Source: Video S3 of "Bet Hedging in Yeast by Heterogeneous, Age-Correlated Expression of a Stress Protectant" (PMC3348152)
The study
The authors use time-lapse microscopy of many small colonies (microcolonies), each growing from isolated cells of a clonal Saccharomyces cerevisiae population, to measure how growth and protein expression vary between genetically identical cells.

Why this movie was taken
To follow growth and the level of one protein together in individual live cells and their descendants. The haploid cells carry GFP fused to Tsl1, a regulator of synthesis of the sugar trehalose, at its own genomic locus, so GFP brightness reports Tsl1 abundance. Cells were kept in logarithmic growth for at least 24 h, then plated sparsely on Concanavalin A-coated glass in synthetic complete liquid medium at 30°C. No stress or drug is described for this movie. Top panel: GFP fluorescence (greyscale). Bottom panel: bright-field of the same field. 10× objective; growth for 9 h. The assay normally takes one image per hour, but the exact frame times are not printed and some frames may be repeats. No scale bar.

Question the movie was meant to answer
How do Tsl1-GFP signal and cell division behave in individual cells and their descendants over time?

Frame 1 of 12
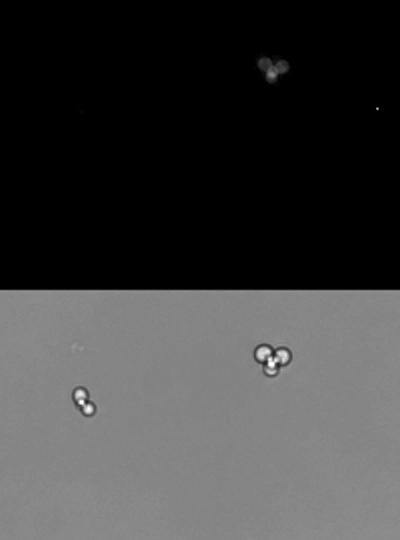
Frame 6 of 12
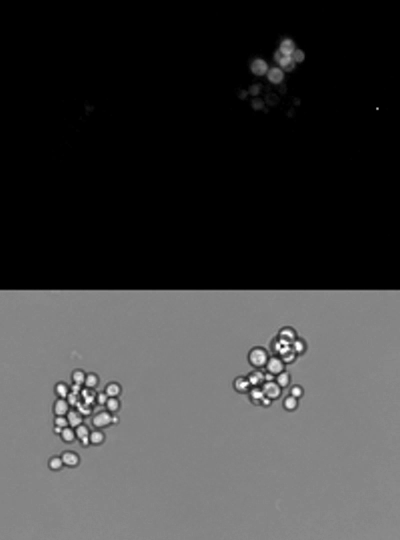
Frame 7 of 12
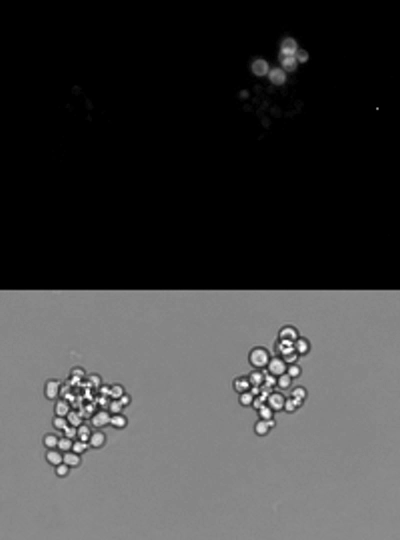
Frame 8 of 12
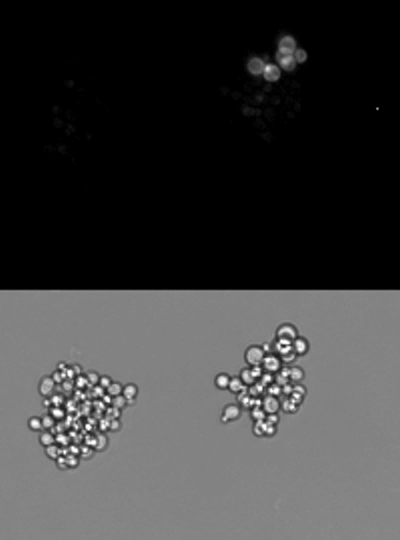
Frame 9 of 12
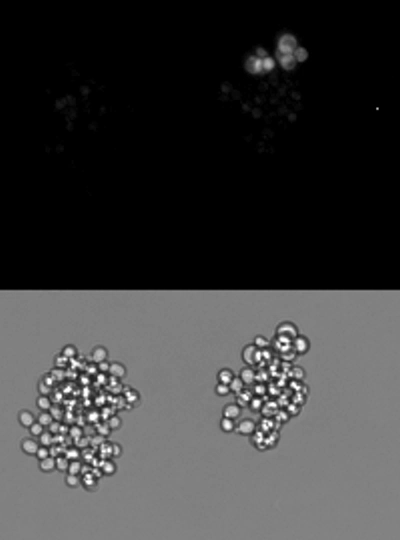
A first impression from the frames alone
One Tsl1-positive founder family splits into a lasting high-Tsl1, slow branch and a low-Tsl1, proliferating branch. Seen: all three founder bodies are Tsl1-positive in frame 1. By frame 6 about six cells are brighter than the founders, while their neighbours are dim and supply most new bodies to frame 12. Earlier notes measured the dim cluster's total signal as nearly constant from frame 4 to 6 while its area more than doubled, and the bright group's total as rising by about a third. Inference: one branch stopped net Tsl1 synthesis and diluted its protein, while the other kept making it. Because the branches share medium and touch, this looks like an exit from a slow state at or near one division, not a nutrient difference. The unexplained part is what makes relatives part ways. An outside origin for the dim cells is unlikely but not excluded.

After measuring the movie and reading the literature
Slow, stress-marked yeast family spawns fast-growing dim relatives
In one small family of slow yeast cells rich in the protein Tsl1, some cells stay bright and slow while dim, almost normally growing relatives appear beside them, which is what the authors made this movie to show.

The right-hand colony starts as three bodies, all carrying Tsl1-GFP. The family brightens together, more than doubling its signal by frame 3, and then separates. The upper cells gain a further 42% in signal between frames 4 and 6 while their area grows at only 0.07 per frame in log units. The lower cells grow at 0.31 per frame, near the 0.35 of the neighbouring fast colony, and their summed GFP stays between 16k and 20k in frames 4-8 while their area rises 3.9-fold. This is one family, the only bright-founded one in the movie.

The tests that would carry the stronger claims fail or cannot be run. Bodies overlap in frames 1-4, so there is no pedigree and no evidence for an exit at one division. The lower cells fade gradually: at frame 4 their peaks still touch the range of the upper ones. Black-level clipping makes the flat total unreliable; restoring 2 to 4 grey levels per pixel turns it into a rise of 35 to 60%. Dilution is therefore likely, but a stop in synthesis is not shown. Descent of the dim cells from the founders is inferred from their position and intermediate brightness.

Other movies limit the generality. Neither bright family in Videos S4 and S5 gives a dim outgrowth in six unstressed frames (0 of 2), and one bright colony in Fig 2B stays small to 8 h. Both S4 and S5 families show bright cells beside a dimmer outgrowth after heat shock (2 of 2), but there the dim total rises, and in S5 the dim mean does not fall steadily. That goes against pure dilution, though display scale varies in S5.

The source paper reports the finding outright. This movie's legend reads "A highly fluorescent slow-growing cell produces low-fluorescence fast-growing progeny" and points to the cells on the right; the text uses the same video for inheritance of the slow bright state. Fig 2B shows the opposite switch, Fig 4 shows the sorted state is transient, and Fig 5 shows Tsl1-rich cells are older on average, with many exceptions. Later work from the same group restates the switching and links slow growth to Msn2.

Why relatives part ways is untested here; age and PKA-Msn2 activity are both plausible. All I add is a rough signal account for one family. The finding is real, intended and published, so interest is low.

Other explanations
Causes of the split (none tested here; they can combine):
1. Age asymmetry: bright cells old or their late daughters, dim cells rejuvenated. For: Fig 5A, B, top-1% Tsl1 cells have more bud scars. Against as sole cause: about a third of those top-1% cells have no bud scar in Fig 5B, and the text says age is not the sole determinant. About 40% as a contributor.
2. Fluctuating cAMP/PKA-Msn2 activity. For: PMC6241136 links Msn2 nuclear occupancy to slow growth. No marker here. About 40% as a contributor.
3. Petite or other heritable defect in the bright branch. For: persistence to frame 12. Against: all founders start bright; the paper argues petites are not a major component of slow colonies. About 10%.
4. Local nutrients: branches touch in liquid medium. About 3%.
Against the split itself:
5. Dim cells came from outside. For: one separate cell appears away from the cluster in frame 5. Against: the other lower bodies were already in the cluster in frame 4, and that cell's peak (28) is far above the fast colony's mean. About 4%.
6. Display or optics. Black-level clipping inflates the bright/dim ratio (18-21x in frames 7-8), overlap raises some peaks, and scaling may vary. None makes touching neighbours in one frame differ this much. About 2% for the split, substantial for zero synthesis.

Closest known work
Nearest: PMC3348152 (opened), the same movie and the same statement, covering both the switch and the inheritance of the bright slow state. Left as new: only my per-branch signal and area totals for one family, which do not settle mechanism.
PMC6241136 (opened, passages): same assay; slow growth linked to Msn2 nuclear occupancy; restates that daughters inherit growth rate with occasional switches either way, citing the source paper. No pedigree of a split in the passages read.
PMC7876269 (opened, passages): TSL1 expression unstable over time, sorted populations regain the initial distribution by 24 h; questions whether initial Tsl1 determines growth. Population level.
PMC4557116 (abstract opening only): slow cells sorted from isogenic populations, stress response and DNA damage.
PMC7598927 (abstract opening only): prematurely old daughters can give rejuvenated cells.

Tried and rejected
Duplicated frames and saturation: none. GFP/bright-field offset 292-293 rows, no sideways shift. Threshold-only segmentation merged the branches in early frames, so bright-field masks were used. A non-zero-pixel mask gave the same dim totals but cannot undo clipping. Pedigree from peaks in frames 1-4 failed. The first S5 crop missed the colony; redone. Two further searches gave no closer lineage study.

